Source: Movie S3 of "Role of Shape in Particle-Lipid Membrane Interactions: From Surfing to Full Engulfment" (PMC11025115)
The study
The authors mix cell-free giant unilamellar vesicles (DOPC lipid) with micrometre-sized SU-8 polymer rods, straight or curved, with flat or round tips. A non-adsorbing polymer, polyacrylamide, creates a tunable rod-membrane attraction (depletion). They test the roles of rod shape and orientation, adhesion strength and membrane tension.

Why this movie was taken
It belongs to the tests of how stably a rod sits on the membrane of a high-tension vesicle. The rod is flat-tipped and contains iron oxide, so an external magnet (about 2-10 mT) can turn it; the magnet is applied and removed at intervals. Single panel, combined bright field and fluorescence: the membrane carries a small fraction of rhodamine-labelled lipid (bright outline); rods are not fluorescent and are seen by bright field. Printed clock 0.0 to 229.5 s; scale bar 10 µm. The polyacrylamide concentration and the times when the field is on are not stated for this movie.

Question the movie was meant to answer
How do the rod's orientation and its contact with the membrane respond when a magnetic field is applied, and what happens after the field is removed?

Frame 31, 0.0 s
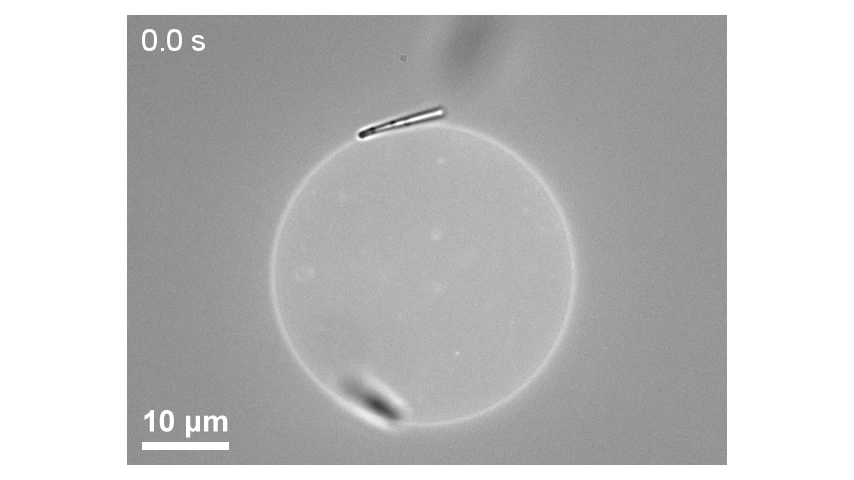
The system is a cell-free lipid vesicle about 35 µm across, a single closed sheet of fluid DOPC that can bend but strongly resists stretching. Non-adsorbing polyacrylamide cannot fit its coils into the narrow gap between a rod and the membrane, so its osmotic pressure pushes the two together. The gain grows with contact area, so a straight rod should favour lying on its side over standing on its small flat tip. Wrapping the rod would require bending the membrane and drawing area against tension, which a tense vesicle resists. The experiment pits this attraction against magnetic torque on the iron oxide, asking which orientations hold and whether the rod returns once released.

The rhodamine-labelled membrane now forms a smooth, nearly perfect circle without visible undulations, consistent with high tension. A rod roughly 10 µm long lies outside, nearly tangent to the membrane: one end meets the outline while the other stands about a micrometre off, partly because a stiff straight rod cannot follow a convex surface. The membrane shows no resolvable wrapping or indentation, so adhesion is probably shallow. A second, defocused rod overlaps the vesicle's opposite edge; its contact cannot be judged. Whether the field is on is unknown, so the slight tilt cannot yet be assigned to it.

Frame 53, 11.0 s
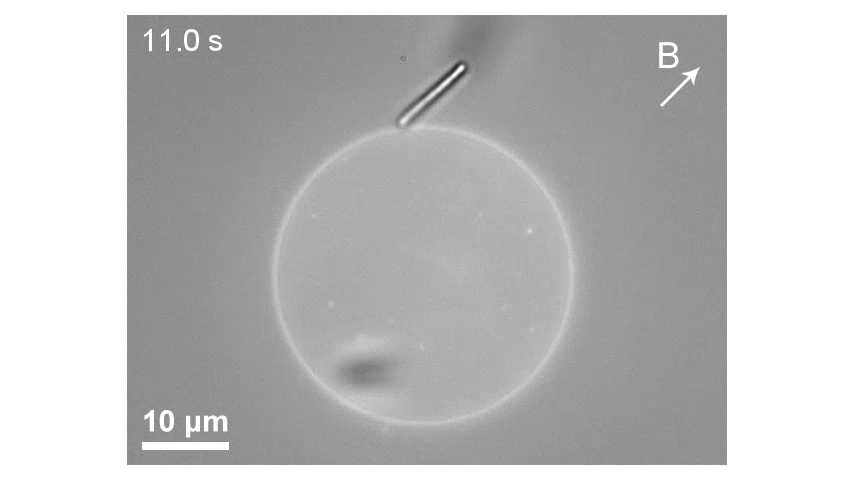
The magnetic torque overcomes the side-on attraction, and the rod peels off the vesicle until only one tip remains at the membrane. No field is marked at 0 to 2 s, so the initial slight tilt belongs to the field-free, adhered state. The field arrow is present by 3.5 s; over the next few seconds the rod swings out of the focal plane, stands nearly upright at 7.5 s, and settles along the field by 9 to 11 s. Its formerly touching end appears to swing outward, a turn of roughly 150° rather than the short 30° route, suggesting a polar magnetic moment along the rod.

Tip contact overlaps much less depletion volume, so the magnet is probably holding a costlier state. The second rod also turns but does not match the field direction in projection; adhesion may constrain it, though defocus hides its contact. The vesicle outline stays circular, with no visible tether or dent, as expected if tension limits deformation and contact is shallow.

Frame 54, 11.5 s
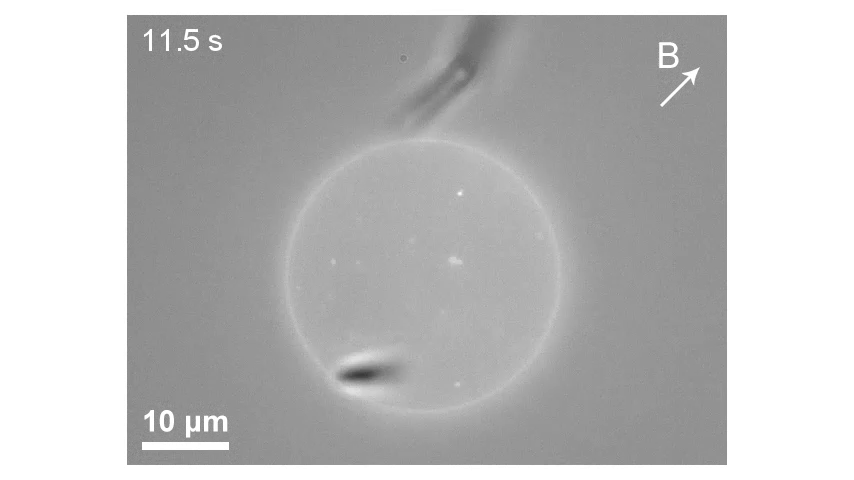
The vesicle and first rod probably keep their arrangement over this half second, with the field still on. The vesicle's outline narrows from about 35 to 32 µm, but this is best read as a refocus onto a smaller cross-section, since the first rod blurs just as the second sharpens. Real shrinkage this fast would require an implausible loss of volume. If the earlier plane was the equator, the new one lies roughly 7 µm from it, and the membrane is circular there too, as expected for a tense sphere.

The second rod now shows one end at the membrane, while its body fades out of focus across the vesicle's projection. It probably lies obliquely along the outer surface of the curved cap, held side-on by depletion, which would explain why it does not match the field direction. Tip-only contact remains possible. A third, blurred rod overlaps the first rod's outer end; magnetic attraction could link them, but overlap in depth cannot be excluded.

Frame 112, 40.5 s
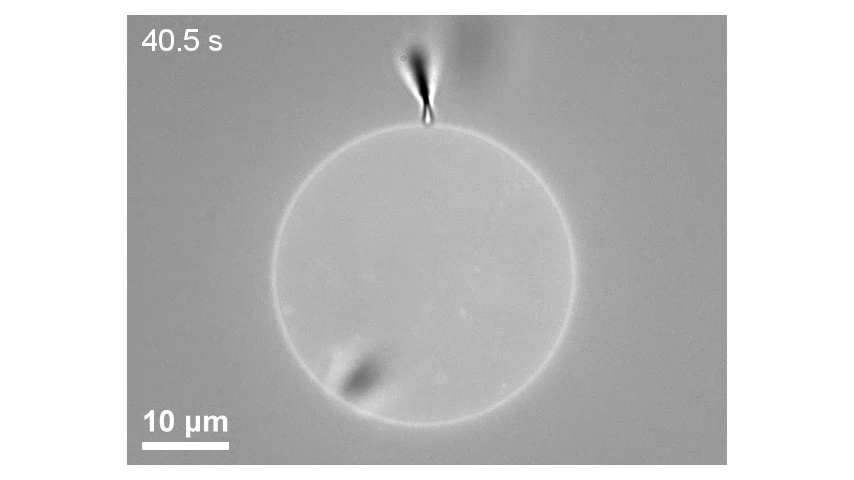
The rod stays standing on its tip after the field is released, so tip contact is probably metastable. The arrow vanishes at 15.0 s, yet 25 s later one end still meets the membrane. The earlier note that the magnet was holding a costlier state needs correcting: side contact may still be lower in energy, but tip contact no longer needs the magnet. Tipping over would probably first lift part of the flat end and lose depletion overlap before the side gains any, creating a barrier.

The turn away from the field direction starts before the arrow goes. Between 13.5 and 14.0 s the rod swings roughly 25° toward perpendicular and leans out of the focal plane, while the second and third rods swing by about 55° and 35°. A jump shared by all three probably means the magnet was being withdrawn, not that adhesion pulled the tip flush. The tip slides about 2.5 µm along the membrane during this turn, then stays put while the rod creeps to nearly perpendicular by about 18 s and rocks gently to the other side. The membrane stays circular without a visible dent, and its return to 35 µm supports refocusing. The second rod swivels at the vesicle edge, its contact unresolved. The third rod holds its direction while the first rocks, arguing against a lasting link.

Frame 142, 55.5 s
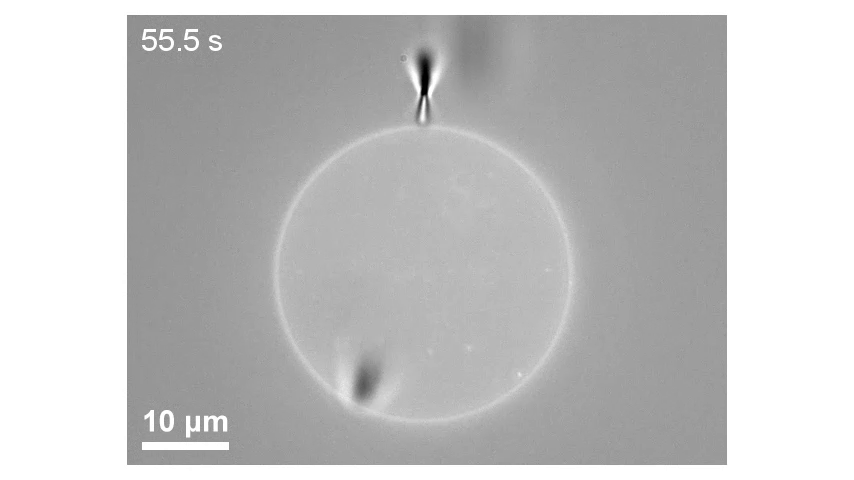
The first rod keeps standing on its tip about 40 s after the field arrow disappeared, which strengthens the case that tip contact is metastable. Its inner end stays within about half a micrometre of the same membrane site, while its axis rocks back from a tilt of roughly 10° to nearly perpendicular. Thermal motion probably drives this rocking, with adhesion across the flat tip resisting larger tilts, though the part of the tilt out of the focal plane cannot be measured.

The second rod swivels by roughly 30° in projection while one end remains at the vesicle edge. Around 43 s the focus passes to a narrower cross-section, where this rod sharpens, supporting its position over the vesicle's curved cap. If it lies side-on, the fluid membrane would let it turn in place without losing adhesion; pivoting on its tip remains possible. Neither rod visibly dents the membrane, which remains circular.

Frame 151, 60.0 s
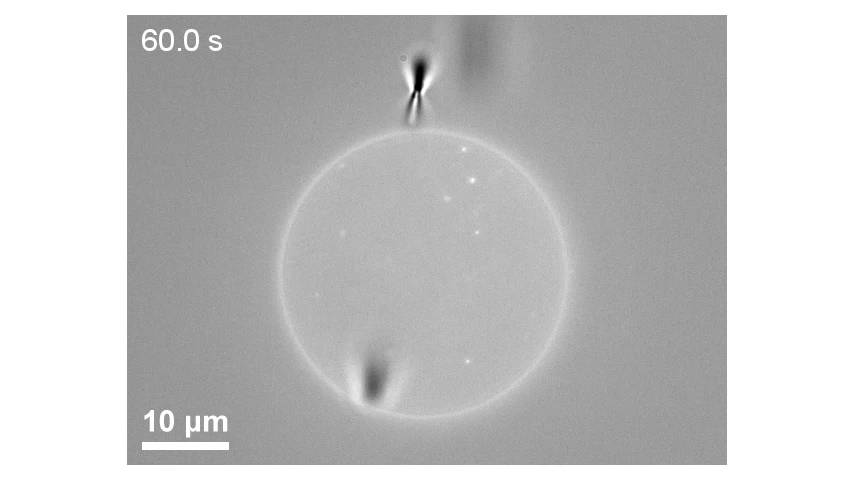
The second rod lies along its side on the vesicle's curved cap, held there by depletion, which settles the earlier doubt in favour of side contact. As the focus passes through successively narrower vesicle sections and back, the sharp part of this rod moves inward along its length and meets the membrane outline at each depth. A rod held by one tip should meet it at only one. The rod also swivels by roughly 20° between 56 and 59 s, consistent with turning on a fluid membrane that keeps its long side adhered.

The first rod still appears to stand on its tip with no field arrow present, rocking a few degrees in projection. Its outer end sharpens several micrometres away from the starting plane, so the earlier "nearly perpendicular" describes only its projection; the true lean is probably larger. Its small gap from the outline at 60 s probably reflects incomplete refocusing, not detachment. Both contact modes thus seem to persist without torque on the same vesicle.

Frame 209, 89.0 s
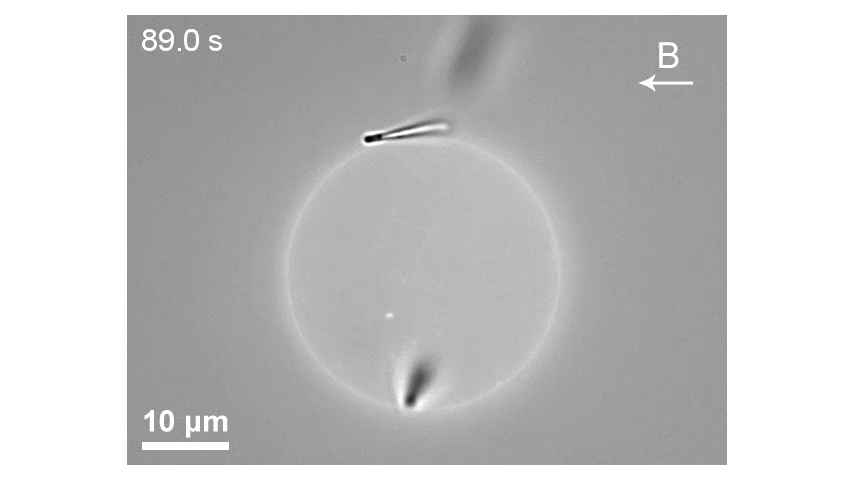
Magnetic torque now lays the standing rod back down, taking it from tip contact to nearly side-on. Without a field, it kept its tip at almost the same membrane site until 81 s, over a minute after release, so thermal motion alone did not tip it. The arrow appears at 81.0 s; from 82 s the outer end swings toward the arrowhead while the inner end shifts about 4 µm the other way along the membrane, and by 86.5 s the rod lies parallel to the arrow. This field points roughly along the local surface, so torque probably carries the rod over the barrier and depletion then favours the larger contact. By 89 s the rod has tilted about 9° past the arrow and slid about 2 µm toward the arrowhead. One end meets the membrane and the other remains slightly off, so full side adhesion is unproven until the field is released.

The second rod swivels without a field, then swings with the first, shifts about 4 µm around the vesicle and lies along the arrow at 85 s. By 89 s it has turned some 60° away again although the arrow is still drawn. Adhesion therefore lets it align; its later misalignment more probably reflects a change in the real field as the magnet moves. The third rod turns by only about 25°, so something may restrain it. The membrane stays circular, with no visible dent.

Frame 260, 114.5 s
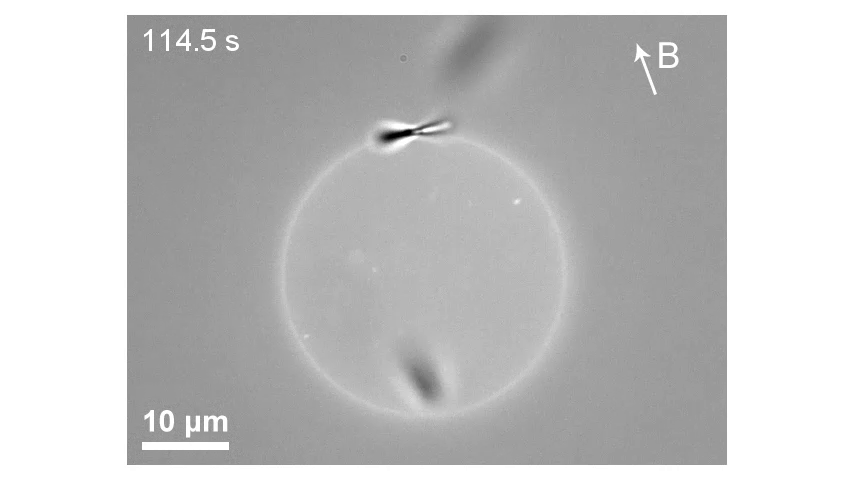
The first rod keeps its side-on posture after the magnet is removed, so side contact holds by itself, as depletion adhesion predicts. The arrow is gone at 92.5 s, and through 114 s the rod never returns to its tip. Its projected tilt grows to roughly 35°, its image shortens, then it flattens again, while its sharpest middle part meets the membrane outline from 102 s onward. It is probably swivelling out of the focal plane on the fluid bilayer, with its ends standing off the curved surface. The second rod also swivels freely, turning about 35° between 97 and 102 s.

From 113.5 s a new field arrow points steeply outward from the first rod's site. By 114.5 s the second rod has turned to within about 15° of it, probably still side-on, which supports the idea that turning within the surface costs little. The first rod must peel off to follow, and has not yet done so, either because adhesion resists or because torque has only begun acting. The membrane shows no visible dent.

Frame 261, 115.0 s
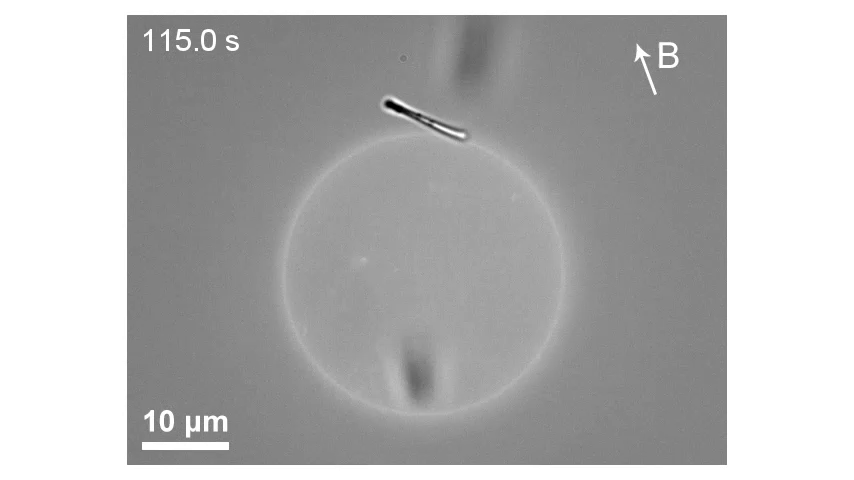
Magnetic torque is now peeling the first rod off its side, and the vesicle keeps hold of only its inner end. In half a second the rod rotates about 35° in projection, while its outer end lifts roughly 4 µm clear of the membrane. Much of that gap comes from the vesicle curving away: at the touching end the rod rises only about 7° above the local surface. It has therefore probably rolled its contact toward that end rather than stood on its tip, giving up depletion overlap along its length. It is still about 45° short of the field.

The third rod, which had held its direction since the last field, turns toward the new one by about 30° in the same half second. This favours torque that had only just begun, although the arrow was already drawn at 113.5 s, over adhesion as the reason for the first rod's delay. The second rod swings about 20°, past the field direction in projection, so its earlier near-alignment may have been partly coincidental. The membrane shows no dent or tether, consistent with shallow contact under high tension.

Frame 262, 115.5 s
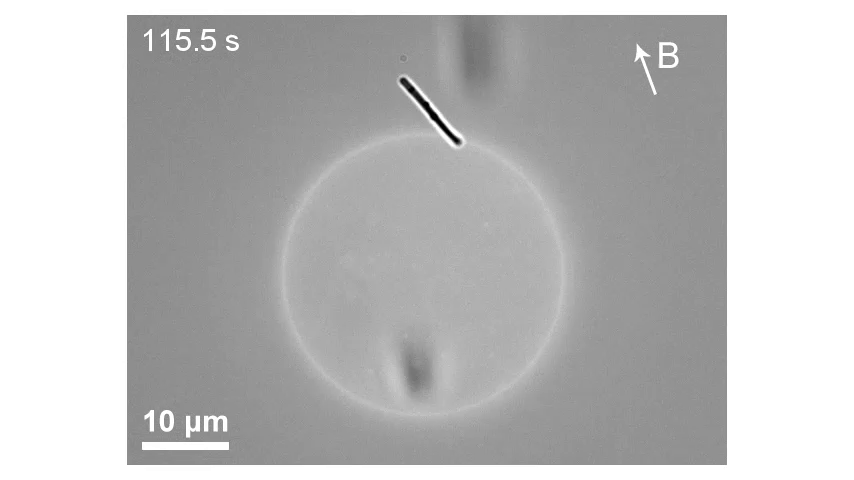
Magnetic torque lifts the first rod further, so side contact has given way to contact at the inner tip. In half a second the rod turns another 25° or so and rises from about 7° to about 33° above the local surface. It is sharp along its whole length, so this angle is nearly its true one. That is too oblique for the flat end to sit flush; probably only the tip's edge touches, leaving little depletion overlap.

The turn slows from about 35° to 25° per half second as misalignment with the field falls to about 22°. Weakening magnetic torque against viscous drag would explain this without noticeable adhesive resistance. The rod's centre moves about 1 µm outward while its inner end stays at the outline, suggesting that the tense membrane supports that end as a pivot. No dent is visible, though a shallow one could hide beneath the tip. The third rod turns about 15° further toward the field, so the same torque is still acting on it, while the second rod and the vesicle barely change.

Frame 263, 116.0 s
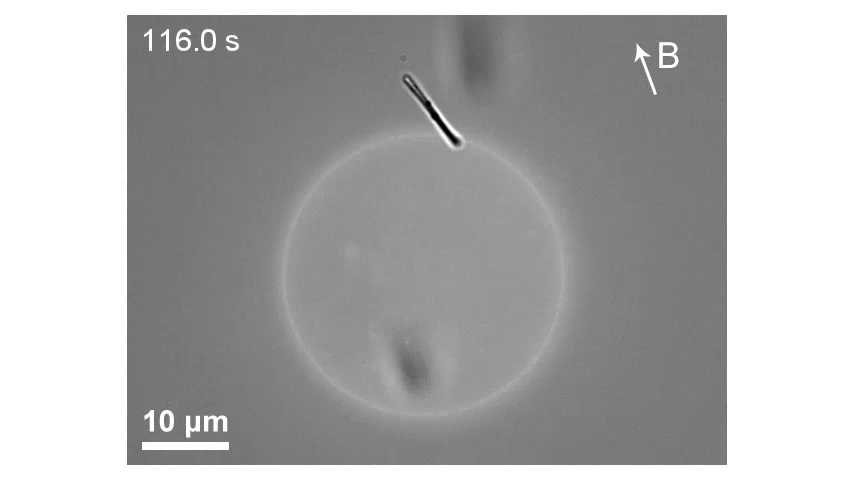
The first rod's turn almost stalls with its inner tip still at the membrane, so something besides weakening torque with alignment is acting. In this half second the rod gains only about 4° in projection, reaching roughly 37° above the local surface and still about 17° short of the field. Torque falling with misalignment against constant drag would predict nearer 10°. Depletion adhesion at the tip's edge, or greater drag close to the membrane, could be slowing it. The field itself may also be uneven: the transmitted light is about 20% dimmer at this moment, probably because the magnet or the hand holding it is still moving across the light path. Some of the turn may also be hidden: the outer half loses its solid dark contrast while the inner end stays sharp, so the rod is probably leaning slightly out of the focal plane.

The second rod swings roughly 10° back toward the field direction, consistent with swivelling on the fluid membrane. The vesicle stays circular without a visible dent, and the third rod barely changes.

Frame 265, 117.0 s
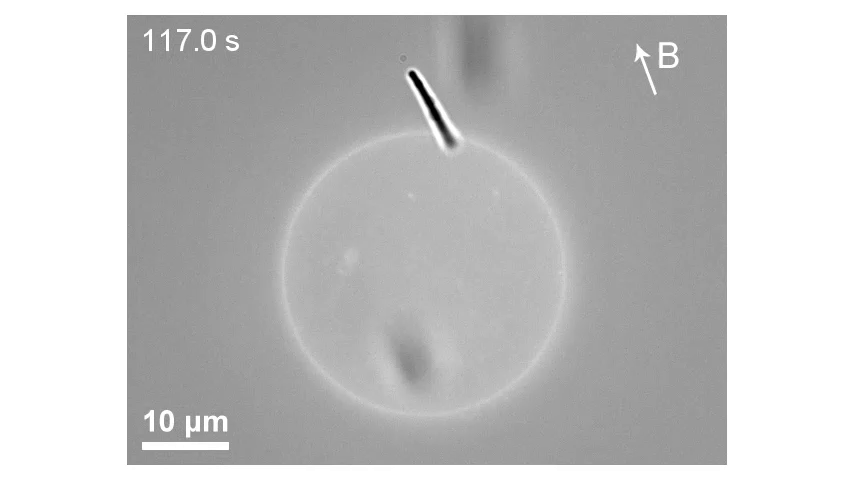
The magnet resumes turning the first rod after a brief stall, bringing it closer to upright on its inner tip. The rod gains nothing measurable until 116.5 s, then turns roughly 9° in the next half second, to about 48° above the local surface and 10° short of the field. Steady torque against constant drag should only slow the rod smoothly. The torque was probably not steady, however: the transmitted light is dimmest at 116.5 s, by about 30%, and returns to normal at 117.0 s as the turn resumes, as if the magnet was being moved into place. Adhesion at the tip's edge giving way, or rotation hidden in depth, could also make such a pause, so it is weak evidence for adhesive resistance.

The rod's centre barely moves while its inner end shifts about half a micrometre the opposite way to the outer end. This qualifies the earlier fixed-pivot picture: the tip can probably slide along the fluid bilayer while remaining adhered, though blur makes that shift uncertain. The membrane stays circular, but blur would hide a shallow dent at the tip. The other rods change little.

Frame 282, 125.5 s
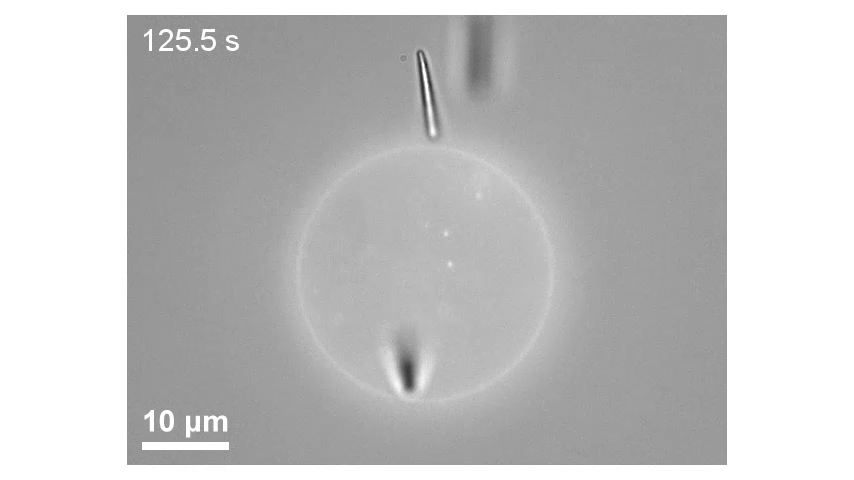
The magnet finishes raising the first rod onto its inner tip, and tip contact appears to outlast the field, though only briefly so far. By 120 s the rod, sharp along its length, parallels the arrow with its tip on the outline, about 60° above the local surface. It then turns past the arrow, reaching roughly 78° by 125.5 s, when the arrow is gone. Most of this overshoot happens with the arrow still present. Adhesion across the flat tip may be pulling it flush with the membrane, but the second rod turns the same way by a similar amount, so the actual field may be changing as the magnet moves.

The tip also slides about 2 µm along the membrane, strengthening the case for sliding on a fluid bilayer. The final gap of about 1 µm probably reflects focusing through a narrower section, where the second rod sharpens at its outer end, rather than detachment. The vesicle shows no dent.

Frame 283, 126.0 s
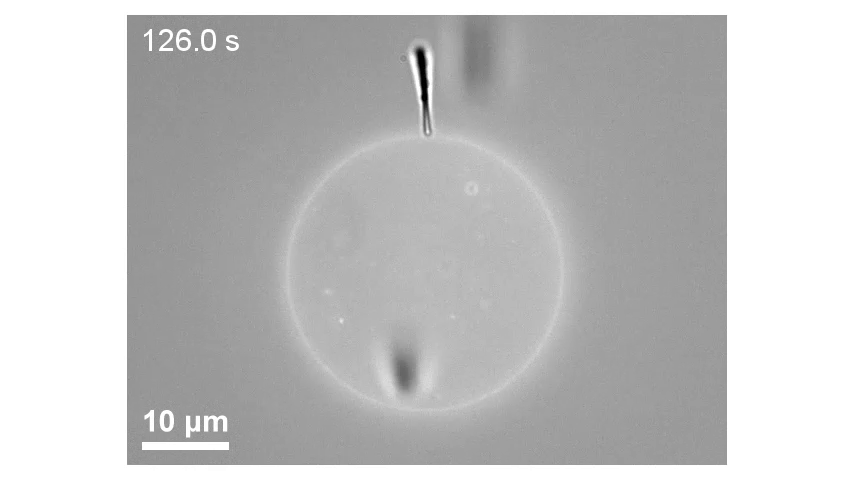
The first rod keeps its inner tip on the membrane with no field arrow present, so the 1 µm gap half a second ago came from focusing through a narrower vesicle section, not from detachment. As the section widens from about 30 to 32 µm, the outline moves out to meet the tip, which itself barely shifts. The rod turns a further 4–6° in projection, to within about 7° of perpendicular, consistent with adhesion drawing the flat tip flush, although thermal rocking could do as much.

If the vesicle is still 35 µm across, this section lies about 7 µm from its equator, where the membrane slopes in depth. A rod standing flush there would lean roughly 20° out of plane, which could explain why its outer half loses focus. The surface angles given earlier are therefore projections only. The second rod blurs as focus leaves its cap, with no clear reorientation. The membrane shows no dent.

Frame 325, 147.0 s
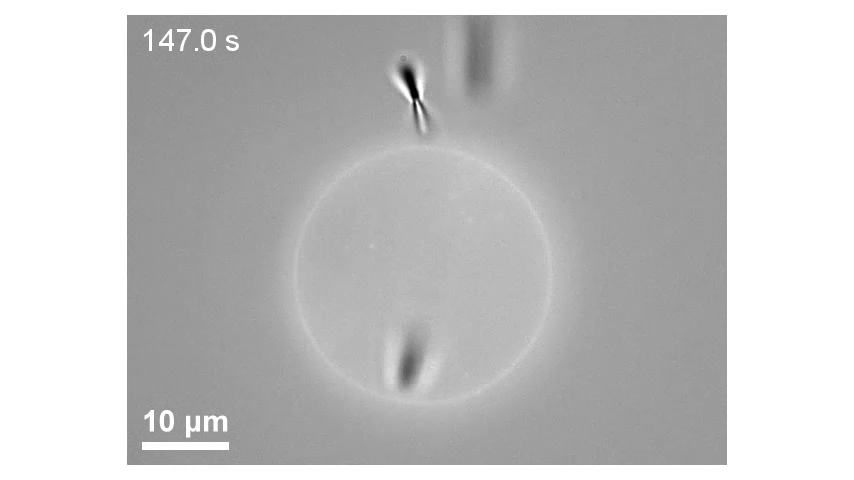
The first rod keeps standing on its tip without a field for at least 21 s, repeating the hold seen after the first release and strengthening the case that tip contact is metastable. No arrow is present, and the inner tip shifts by only about half a micrometre while the axis rocks, from nearly perpendicular to about 20° off at 140 s, then back to roughly 15°.

The rod also leans well out of plane: its projected length falls from about 10 to 7 µm at 136.5 s, then partly recovers as its outer end stays blurred. That implies a lean of perhaps 40°, more than the 20° expected for flush standing, so thermal rocking probably lifts part of the flat tip without tipping the rod over.

The 1.6 µm gap at 147 s accompanies a section narrowed to about 29 µm, and the tip's distance from the vesicle centre barely changes, arguing against detachment. The second rod swivels by roughly 15°, still at the edge. No dent is visible.

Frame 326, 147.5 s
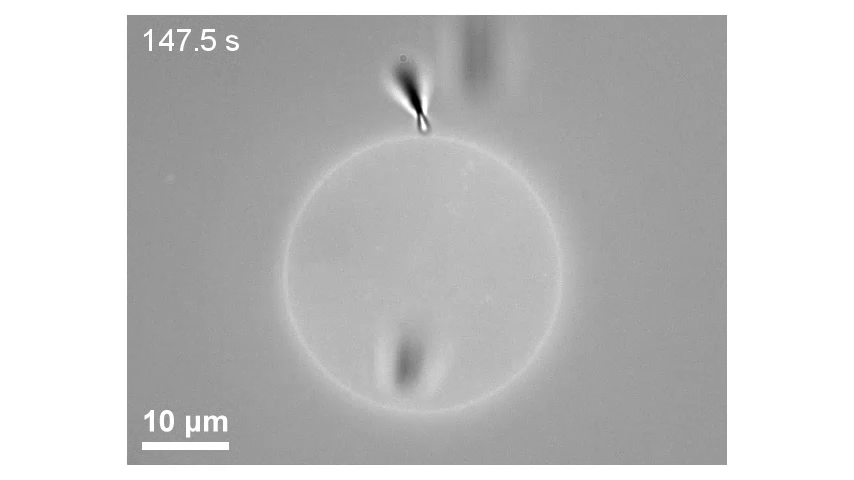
The first rod keeps its tip adhered with no field arrow present. The gap half a second ago did not come from detachment: as focus returns to a wider vesicle section, about 30 to 32 µm, the outline moves out until only about 0.4 µm separates it from an almost stationary tip.

The rod's lean out of plane gains independent support. Its contrast flips from dark to bright where the rod crosses the focal plane, and that crossing slides about 2 µm toward the tip. For a 35 µm sphere, the focus moved about 2 µm toward the equator, implying a lean of roughly 45°, close to the 40° from foreshortening. The outer end leans away from the equatorial plane, the way the local membrane normal tilts, but well beyond the 20° or so for flush standing, so the flat tip is probably held mainly by one edge.

The projected tilt changes by only a few degrees, the second rod blurs without clear reorientation, and the vesicle shows no dent.

